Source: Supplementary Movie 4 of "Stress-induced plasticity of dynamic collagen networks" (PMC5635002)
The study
The authors examine how 3D type-I collagen gels respond to mechanical forces, using pairs of MDA-MB-231 breast cancer cells embedded in the gel, a microstretching device, bulk rheology and a computer model of the fibre network.

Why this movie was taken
The microstretching device applies a local mechanical deformation to the gel, meant to resemble that produced by a cell pair. The stretch is held for a set "dwell time" and then released; the listed dwell time here is 1 hour, and a companion movie uses 10 minutes. Single panel, confocal reflection imaging: green is light reflected by the material, chiefly collagen fibres, not a fluorescent label. The text available does not identify the two bright rings and mentions no cells for this movie. The printed clock runs from 00:00:00 to 00:41:30 in the usable frames, shorter than the listed dwell, so it is unsure which parts of the stretch, hold and release are covered. Scale bar 250 µm.

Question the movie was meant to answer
How does the collagen network respond to a local stretch imposed by a device, and what is its state after the stretch is released?

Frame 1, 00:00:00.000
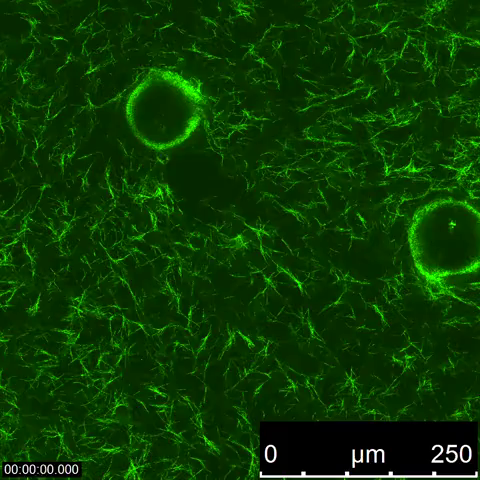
The system is a reconstituted type-I collagen gel, apparently without cells: collagen molecules assemble into fibrils, which bundle and cross to form a water-filled network held together by entanglement and weak, mostly non-covalent contacts. In other work on such gels, slack fibres bend and rotate easily under small loads, then straighten along the tension axis, so the network stiffens and carries force over long distances. If the load is held, weak contacts can slip and re-form, turning elastic deformation into lasting remodelling. A contracting cell pair would pull the matrix this way; here a device replaces the cells, separating fibre mechanics from cell adhesion, secretion or proteolysis. The hour-long dwell asks how much of the imposed alignment the network retains after release.

The two rings, each about 85 µm across and far larger than single cells, are probably the device's probes in cross-section, with reflective surfaces or adhering collagen. Between them no continuous dense tract joins the probes; short fibres point many ways, though some on the upper side of the gap lie roughly side by side. Fibres converge at the lower edge of one probe, and a fibre-poor pocket about 70 µm across borders the other, suggesting local disturbance, perhaps from insertion. The same fibres and pocket can be recognised in the companion 10-minute recording, most closely at its end, so this gel had probably been stretched once already. It looks little strained, but it may not be a fresh, unloaded network.

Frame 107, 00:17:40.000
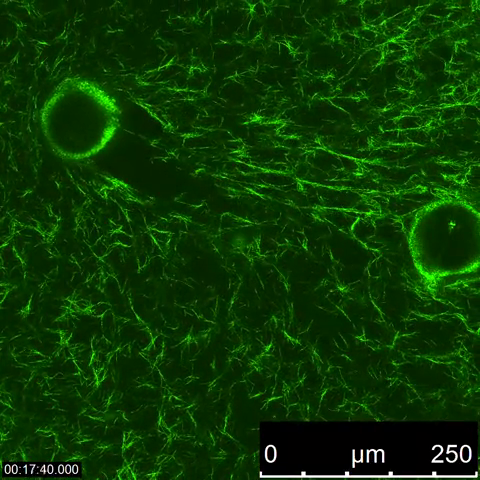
The collagen network is now being stretched, and it responds by aligning its fibres. It barely changes for the first eight minutes, so that state serves as the pre-stretch baseline. One ring then moves away, and by 17:40 it has travelled about 100 µm while keeping its shape, partly sideways near the end. The other stays put, which supports reading them as a moving and a fixed probe. Their spacing grows by about a quarter.

Between them, mainly above the direct line joining the probes, scattered fibres become longer, roughly parallel tracts converging on the fixed probe. Their shared orientation hardly rises over the first 40 µm or so of pull, then roughly doubles. Slack fibres therefore probably take up the early pull by shifting and unbending before they rotate and straighten; new collagen is not needed. The gel farther below is also dragged about 10–30 µm toward the moving probe but forms no tracts, so the pull reaches far while alignment stays local.

The fibre-poor pocket lengthens and narrows behind the moving probe, and a second gap opens at the probe's trailing face. This suggests partial detachment or tearing there, with pull passing mainly through fibres at the flanks. Alignment under load does not yet show lasting remodelling; only release can test that.

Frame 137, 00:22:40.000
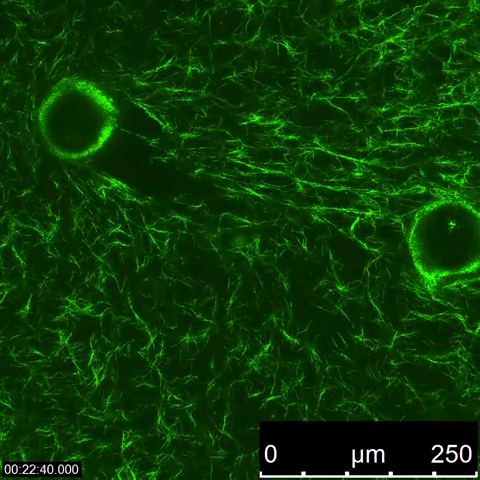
The collagen network is now being held at nearly constant stretch, so the 17:40 state was already close to the end of the pull. Over these five minutes the moving probe edges outward by only about 3 µm, against roughly 100 µm before, and the fixed probe stays put. About half of that comes in a brief step near 19:00, and the rest is gradual. The aligned tracts keep their course and follow by about 1 µm, while fibres flanking the moving probe follow by about 2 µm. The network is therefore still mechanically continuous, and the disordered gel below neither joins the tracts nor recoils.

A still network need not be mechanically idle. In other work, collagen gels held at fixed strain lose stress with relaxation times from under a second to more than 100 seconds, attributed to sliding of fibres and fibrils (PMC12283068). Such sliding could be under way here, but it would be too small to see and no force is measured.

The pocket behind the moving probe persists without clearly widening, and a thin strand still crosses part of it to the probe. The earlier damage is therefore not visibly spreading, and the flanking fibres probably still carry the load.

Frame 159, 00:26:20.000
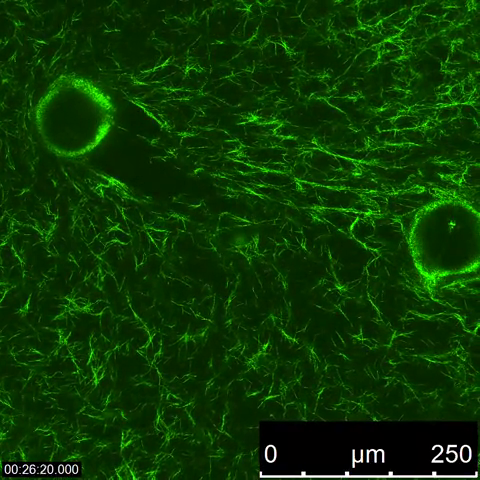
The collagen network remains held under stretch, after another small increment. The moving probe shifts outward by about 4 µm within the first 20 seconds, then moves by no more than about 1 µm over the remaining three minutes. That stop-and-hold pattern suggests a device step rather than continuous yielding of the gel.

Fibres on both flanks of the moving probe follow by roughly 2.5–3 µm, and those beside the fixed probe and in the gel farther below by about 1–2 µm. The network is therefore still mechanically linked to the probe, with the added displacement spread over many fibres and fading with distance.

Afterwards the aligned tracts keep their course, and the pocket and its broken-looking thin strand persist without clear further tearing. The network shows no visible flow or recoil at this strain. Stress could still be relaxing through contact exchange, but images without force readings cannot show it, and retained alignment remains untested until release.

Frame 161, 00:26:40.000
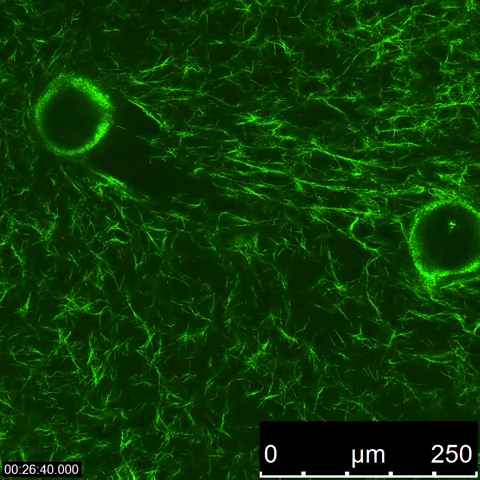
The collagen network stays stretched and aligned, but the hold is not perfectly fixed. Over these 20 seconds the moving probe shifts outward by another 1.7 µm or so, while the fixed probe stays still. The direction is away from the fixed probe, so it is not the start of release.

The collagen follows. Fibres on the lower flank of the moving probe move almost as far as the probe, those on the upper flank about half as far, and the tracts near the fixed probe about 0.5 µm. The load path between the probes is therefore still continuous, with little slack at the probe's lower flank. The gel farther below also shifts by about 1 µm, so part of this may be a movement of the whole gel past the fixed probe and not added local stretch. The pocket does not visibly tear further. One small shift cannot show whether stress is relaxing, and retention of alignment remains untested.

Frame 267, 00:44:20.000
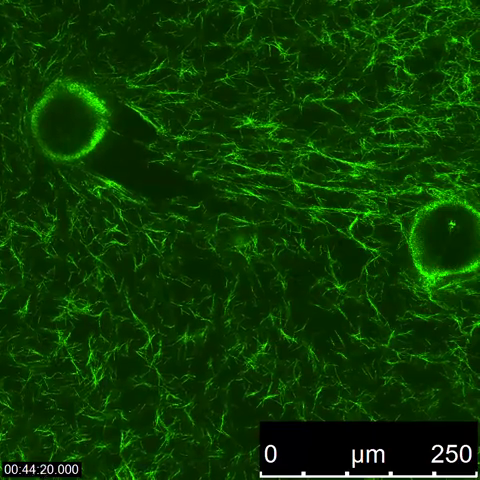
The collagen network stays stretched and aligned for almost 18 more minutes, with no release. The moving probe does shift about 8 µm, so the hold is not perfectly fixed. It moves sideways in small steps, mainly between 32 and 36 minutes and again after about 41 minutes, on top of a slow outward drift. Because much of this is sideways, probe spacing grows by only about 3 µm, so device drift or adjustment fits better than a deliberate new stretch.

Fibres on the moving probe's upper flank follow by about 6 µm, those on its lower flank by about 4 µm, and those near the fixed probe and in the gel farther below by about 1–2 µm. The network therefore still couples to the probe, with deformation fading over distance. Its overall alignment does not change. The pocket shows no clear new tear. Some fibres near the upper-right side fade or appear, perhaps from a small focal shift.

Weak contacts have had time to slip and re-form, as known from other collagen gels, but alignment maintained under load cannot show this.

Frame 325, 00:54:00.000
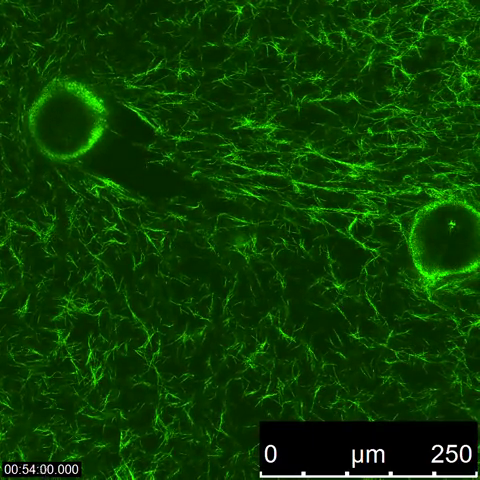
The collagen network stays stretched and aligned for nearly ten more minutes, with no sign of release. The moving probe shifts outward by only about 3 µm, much of it in the first two minutes, while the fixed probe stays put. This continues the slight drift of the hold.

Fibres flanking the moving probe follow by about 2.5 µm, and the tracts nearer the fixed probe and the disordered gel farther below by about 1–2 µm. The flanking fibres therefore still transmit the pull, and it spreads well beyond the aligned tracts, although a small focal change, suggested by fibres fading in and out in the upper gel, limits precision. The pocket and its short strand persist without clear new tearing.

By the printed clock, the network has been held near full extension for about 36 minutes. If weak contacts are slipping and re-forming, the degree of alignment does not change, so whether the alignment has become lasting remains untested.

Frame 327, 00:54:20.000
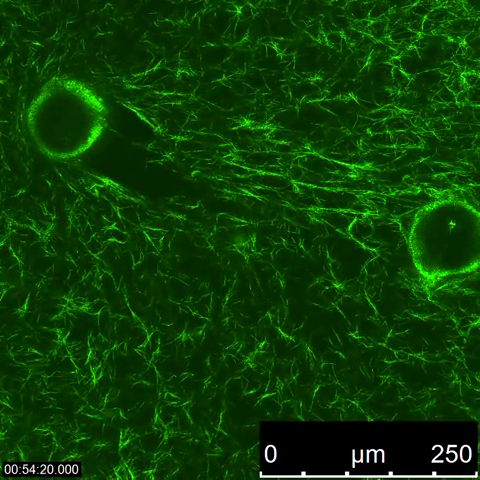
The collagen network stays stretched and aligned, and nothing in these 20 seconds suggests release. The moving probe shifts outward by about 1.7 µm, while the fixed probe stays put. The shift adds slightly to the stretch, so it fits the drift or small adjustments of the hold seen earlier.

The network responds much as it did to the similar shift at 26:40. Fibres on the moving probe's lower flank follow almost fully, those on its upper flank by about half as much or less, and the tracts near the fixed probe by 0.7 µm or so. The gel farther below moves about 1–1.5 µm, nearly as much as the probe, so the whole gel may be shifting slightly past the fixed probe. The pocket does not visibly tear further. After more than half an hour of hold the collagen therefore still moves with the probe, with no sign of slip at its surface, but whether the alignment has become lasting is still untested.

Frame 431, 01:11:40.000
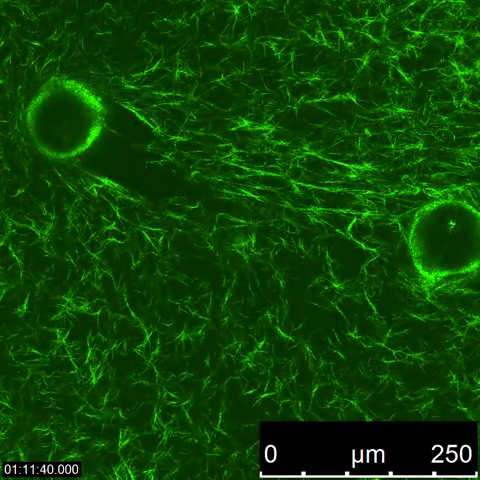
The collagen network stays stretched and aligned for another 17 minutes, with no release and almost no movement. The moving probe shifts outward by only about 1 µm, and the fixed probe stays put, so the drift of the hold has nearly stopped. The tracts reaching the fixed probe keep their course, the pocket and its short strand persist without visible tearing, and the gel below moves by no more than about 1 µm.

Fibres in the upper gel near the fixed probe gradually fade or appear while their neighbours stay in place, which fits slow focal drift or slight out-of-plane movement better than fibre breakage or assembly.

The network has now been held near full extension for about 54 minutes, approaching the listed one-hour dwell. In other collagen gels, stress relaxes with characteristic times from under a second to more than 100 seconds (PMC12283068), so much of the initial stress has probably relaxed while the fibres stayed aligned. Only recoil on release could show how much of that alignment has become lasting.

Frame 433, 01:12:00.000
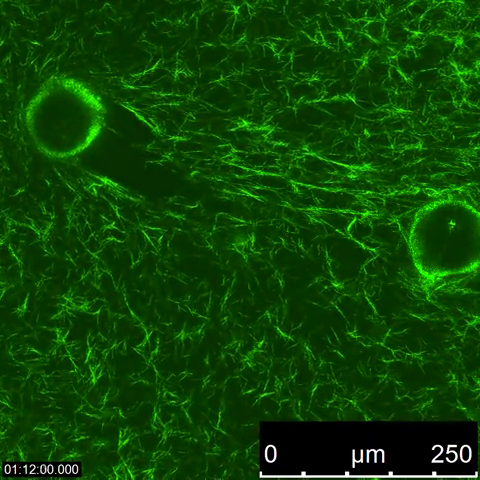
The collagen network stays stretched and aligned, with no release. Over these 20 seconds the moving probe shifts by about 1 µm away from the fixed probe, which stays put. The flanking fibres, the tracts and the gel farther below all shift by roughly 1 µm too. Because even distant collagen moves as far as the probe, this looks more like a slight movement of the whole gel past the fixed probe than a new local stretch.

The imposed shape therefore persists. The probes still prevent the network from shortening, so fibres carrying elastic tension and fibres whose contacts have already slipped and re-formed would look the same. The pocket's outline argues against fresh tearing at the moving probe, so the flanking fibres probably still anchor the stretched region. How much alignment the collagen can keep without that support remains untested.

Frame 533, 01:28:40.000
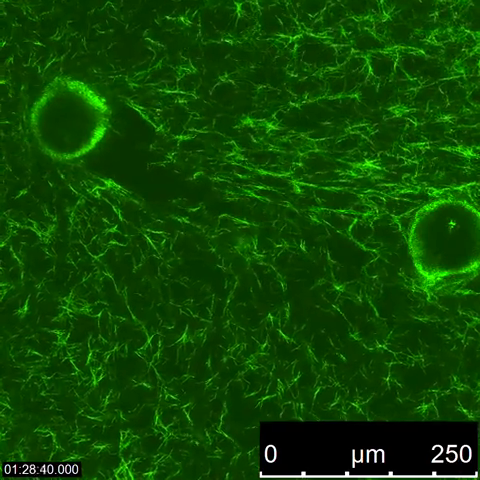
The collagen network is entering release. It stays stretched and aligned until about 1:26:00, with the moving probe shifting only 2–3 µm, mostly sideways near 1:13–1:14. That probe then starts back slowly and speeds up, and by 1:28:40 it has moved about 7 µm toward the fixed probe, which stays put. This is the first clear inward shift, so slow outward drift cannot explain it. The network had been near full stretch for about 68 minutes, so the timing fits the end of the one-hour dwell.

The whole network begins to return with it: fibres flanking the moving probe by about 5 µm, and the tracts near the fixed probe and the gel farther below by about 3 µm. Fibres on the moving probe's lower flank look less straight, suggesting that they are losing tension. Elastic recoil or a push from the returning probe could explain this. Many upper-gel fibres also fade or appear, probably from an out-of-plane shift, so their fading does not show breakage.

The main tracts near the fixed probe remain aligned, but so little of the roughly 100 µm pull is undone that this cannot yet show lasting remodelling.

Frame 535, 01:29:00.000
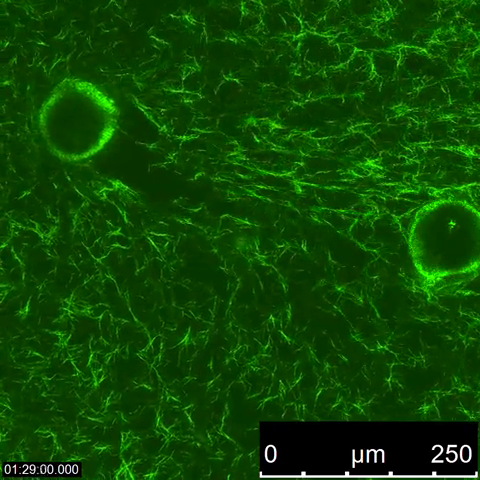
The network is now clearly being released: the moving probe returns another 9 µm or so toward the fixed probe within 20 seconds, bringing the total return to roughly 15 µm of the 100 µm pull. The fixed probe stays put.

Collagen follows unevenly. Fibres on the moving probe's lower flank travel most of that distance, those on the upper flank about half, and the pocket's far edge only 1–2 µm. The pocket therefore shortens because the probe moves into it, without visible healing. A direct push now looks less likely, because fibre-poor space lies ahead of the probe. The flank fibres are probably recoiling elastically or being carried by their attachments to the probe, but without force readings these look alike.

Tracts nearer the fixed probe keep their course and spacing with almost no shift, as if slack is first taken up near the returning probe. They could still hold tension, so their alignment is not yet evidence of lasting remodelling.

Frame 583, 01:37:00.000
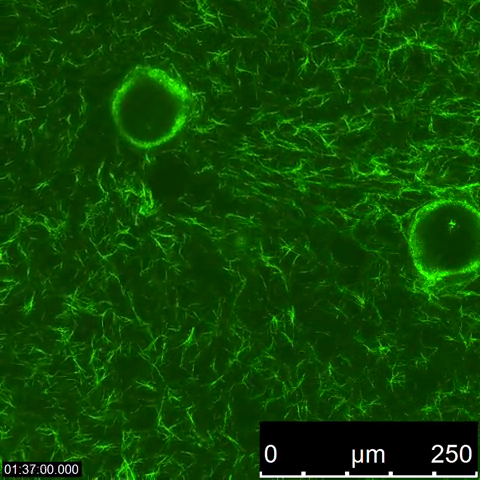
The collagen network has now lost most of its imposed stretch, but it does not return with the probe: its fibres shorten and buckle while keeping part of their alignment and most of their displacement. The moving probe returns about 85 µm more, two thirds of it in the first three minutes, then slows and drifts partly sideways. Probe spacing falls to about 378 µm, still some 15 µm above its pre-stretch value.

On the moving probe's lower flank, straight fibres fold into a compact curl within 80 seconds, then shift only about 10 µm as the probe continues. In other work, collagen bears tension but buckles under compression (PMC6868165), so this fits compression of collagen lengthened during the hold. The pocket ahead of the probe shortens to a rounded hole about 50 µm wide and fibres crowd the probe's leading edge, so pushing, which I discounted earlier, now probably contributes.

The tracts between the probes move back only about 5–10 µm and the gel below 2–5 µm. Near the fixed probe the tracts are shorter and wavier, yet clearly more aligned than they were at the same spacing during the pull. This is the first evidence of lasting remodelling, probably through slipped and re-formed contacts. Residual stretch, compression by the probe and fibres temporarily caught out of place remain alternatives.

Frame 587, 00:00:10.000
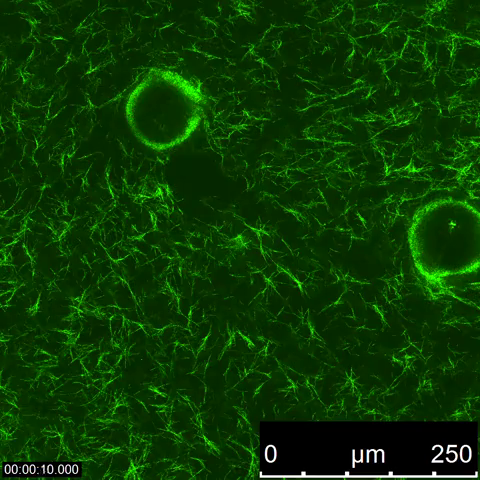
The recording starts again here, so the network has not relaxed further: after a blank frame the clock returns to the start, and the collagen matches its 00:00:00 state fibre for fibre. This is the pre-stretch network, with the probes about 363 µm apart, and it offers a direct reference for the released network of 1:37:00.

Against that reference, the one-hour stretch left clear traces. Here the fibres near the fixed probe are short and point many ways, whereas after release they were more parallel. The fibres between the probes lie about 35–45 µm farther from the moving probe's side than they did after release, and the gel below about 10–25 µm farther, although the moving probe itself had come back to within about 16 µm. The collagen on that probe's lower flank forms a loose cluster here, where release left a compact curl, and the fibre-poor pocket is about 70 µm across against about 50 µm. The pocket was thus present before the stretch. Probe displacement was not quite undone at 1:37:00, but it was too small to account for shifts of this size by itself, so much of the network had stayed deformed, at least for those minutes.

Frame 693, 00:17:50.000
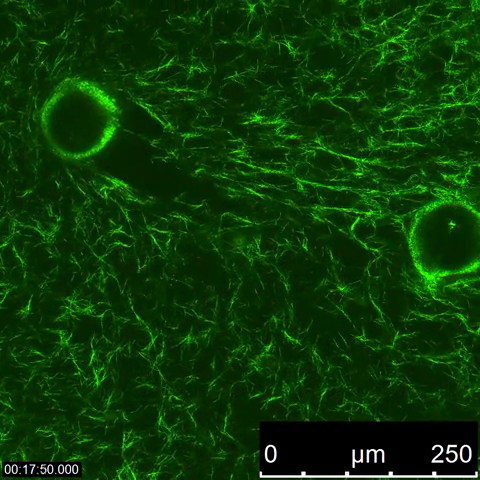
The collagen network is being stretched from rest to alignment, and this is the first pull seen again, since probe positions and fibres repeat the first pass. It therefore adds no second test, but it allows a closer look at the intermediate steps. The network stays still for about eight minutes. The moving probe then travels about 100 µm, slowing after about 14 minutes, and spacing grows from about 363 to 450 µm.

Alignment lags the pull. At about 10 minutes, after almost 30 µm of pull, fibres between the probes remain short and wavy and no more parallel than at rest. Most of the rise comes between about 11 and 14 minutes, and long tracts are distinct by 15 minutes. Slack fibres probably shift and unbend first, then rotate and straighten once the slack is used up. The lower gel is carried along without forming tracts. Gaps meanwhile open behind the probe and the pocket lengthens and narrows, suggesting local detachment or tearing. The evidence for retained alignment still comes from the 1:37:00 state.

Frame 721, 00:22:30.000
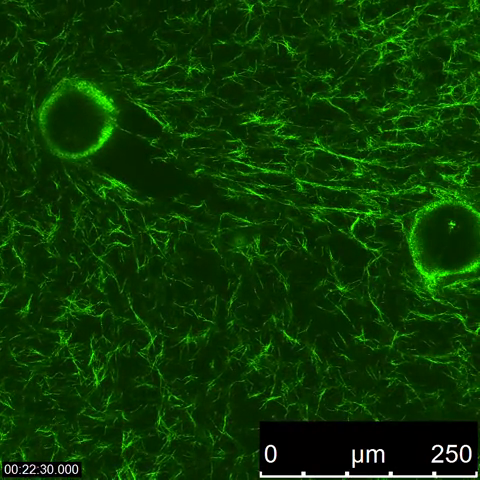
The collagen network has gone from being pulled to being held, and it stays aligned with almost no further rearrangement. Over nearly five minutes the moving probe edges outward by only about 2–3 µm, against roughly 100 µm during the pull, while the fixed probe stays put. This is the replayed hold, so it should not count as a second, independent test.

About half of the outward movement comes in one brief step between 19:10 and 19:30, and the rest is spread over the interval. Device settling could give both; gradual yielding of collagen at the probe could add to the slow part, and these look alike without force readings.

The flanking fibres follow by about 2 µm and the tracts toward the fixed probe by about 1 µm. The collagen is therefore still coupled to the probe, with the displacement fading along the load path. The thin strand still spans part of the pocket, whose far edge moves by less than 1 µm, so no new tearing is visible.

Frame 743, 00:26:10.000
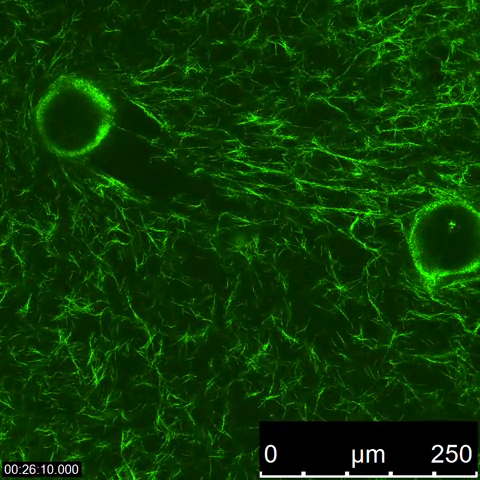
The collagen network remains held under stretch after one more small outward step, which its fibres follow by less and less with distance from the moving probe. That probe shifts by roughly 4 µm within the first 20 seconds and then moves by no more than about 1 µm for more than three minutes, while the fixed probe does not move. Such a stop-and-hold pattern fits a device adjustment better than continuous yielding of collagen, although the slower drift before it may have had another cause. This is the replay of the step seen in the first pass, so it adds no independent test.

Fibres on the moving probe's flanks shift by about 3–4 µm, while the tracts at the fixed probe and the gel farther below move by about 1–2 µm. The flanks therefore still transmit pull with little slip at the probe, and the displacement is shared among many fibres. The thin strand still crosses part of the pocket and no new tearing is clear, so any ongoing stress relaxation leaves no visible trace.

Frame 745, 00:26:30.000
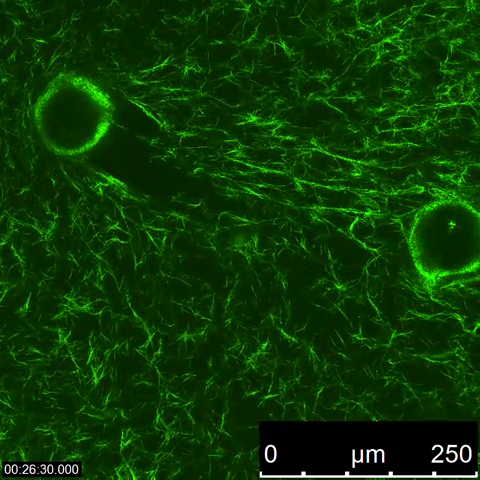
The collagen network remains held and aligned while the moving probe makes another very small outward shift, which the network follows. The probe moves by about 2.5 µm, and the fixed probe stays still. This is the shift seen in the first pass between 26:20 and 26:40; the two views sample it ten seconds apart. A brief step after minutes of stillness fits device adjustment or slip better than steady yielding of collagen.

Fibres on both flanks move by about 1.5–2 µm, the tracts toward the fixed probe by about 0.7 µm, and the gel farther below by about 1.3 µm. The flanking fibres therefore remain attached to the probe, with only a little of the shift lost in slack or slip. Because the lower gel moves more than the tracts, part of the shift may carry the whole gel past the fixed probe. No new tearing is visible, and stress relaxation during the hold remains untested.

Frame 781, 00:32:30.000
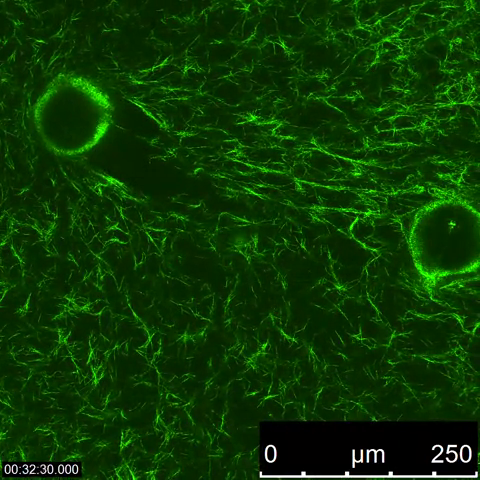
The collagen network holds its stretched, aligned shape for six minutes without visible rearrangement, because both probes now stay put to within about 1 µm. The flanking fibres, the tracts running to the fixed probe and the edges of the pocket keep their positions, so the gel shows neither slow yielding nor spreading tears. This stillness supports reading the small outward shift before it as a brief step rather than steady creep.

Some fibres above the fixed probe gradually brighten or fade while their neighbours stay in place, which fits slight focal drift better than breakage or assembly. In other collagen gels, stress falls within minutes at fixed strain as weak contacts slip and re-form. If that is happening here, it involves bond exchange or slip too small to displace fibres visibly, so the images cannot tell a network still carrying its initial tension from one that has partly relaxed.

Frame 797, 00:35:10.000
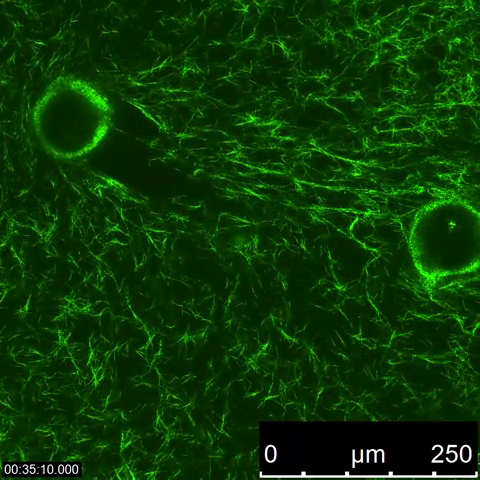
The collagen network stays stretched and aligned while the moving probe shifts about 3–4 µm almost sideways, across the line joining the probes. Spacing therefore hardly changes, and little extra stretch is imposed. The shift comes in two similar steps, one in the first 20 seconds and one in the last 40 seconds, with near-stillness between them, so device drift or a small adjustment fits better than collagen yielding along the pull.

Fibres on the moving probe's flanks follow by roughly 1.5–2.5 µm, gel beside the lower flank by about 1 µm, and the tracts near the fixed probe by only about 0.5 µm. The flanks are therefore still coupled to the probe, with displacement fading over distance, perhaps through fibre bending or small rotations. Sideways motion fades more strongly toward the fixed probe than outward motion did, as expected if slender fibres bend more easily than they stretch. The pocket shows no new tearing. This partial following shows coupling but does not reveal how much tension remains.

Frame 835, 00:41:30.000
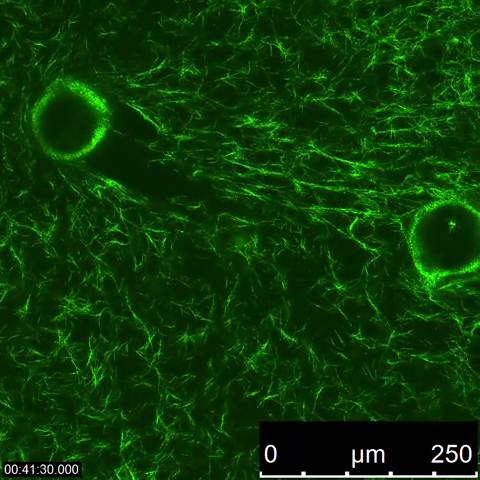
The collagen network stays stretched and aligned for another six minutes, with only slight adjustment near the moving probe. That probe settles about 1 µm further sideways in the first minute, drifts outward by roughly 1 µm between about 37 and 40 minutes, then shifts sideways again by 1–2 µm after 40 minutes. Spacing therefore grows by only about 1 µm.

Fibres on the probe's upper flank follow by about 2 µm, and the tracts nearer the fixed probe by about 1 µm. The flank is therefore still coupled to the probe, and the pocket shows no new tearing.

After roughly 25 minutes near full stretch, weak contacts may have slipped and re-formed, but the held shape cannot show it. In this replayed pass the network is still under load, so evidence for lasting change still rests on the 1:37:00 state, where residual stretch, tension and compression were not excluded.

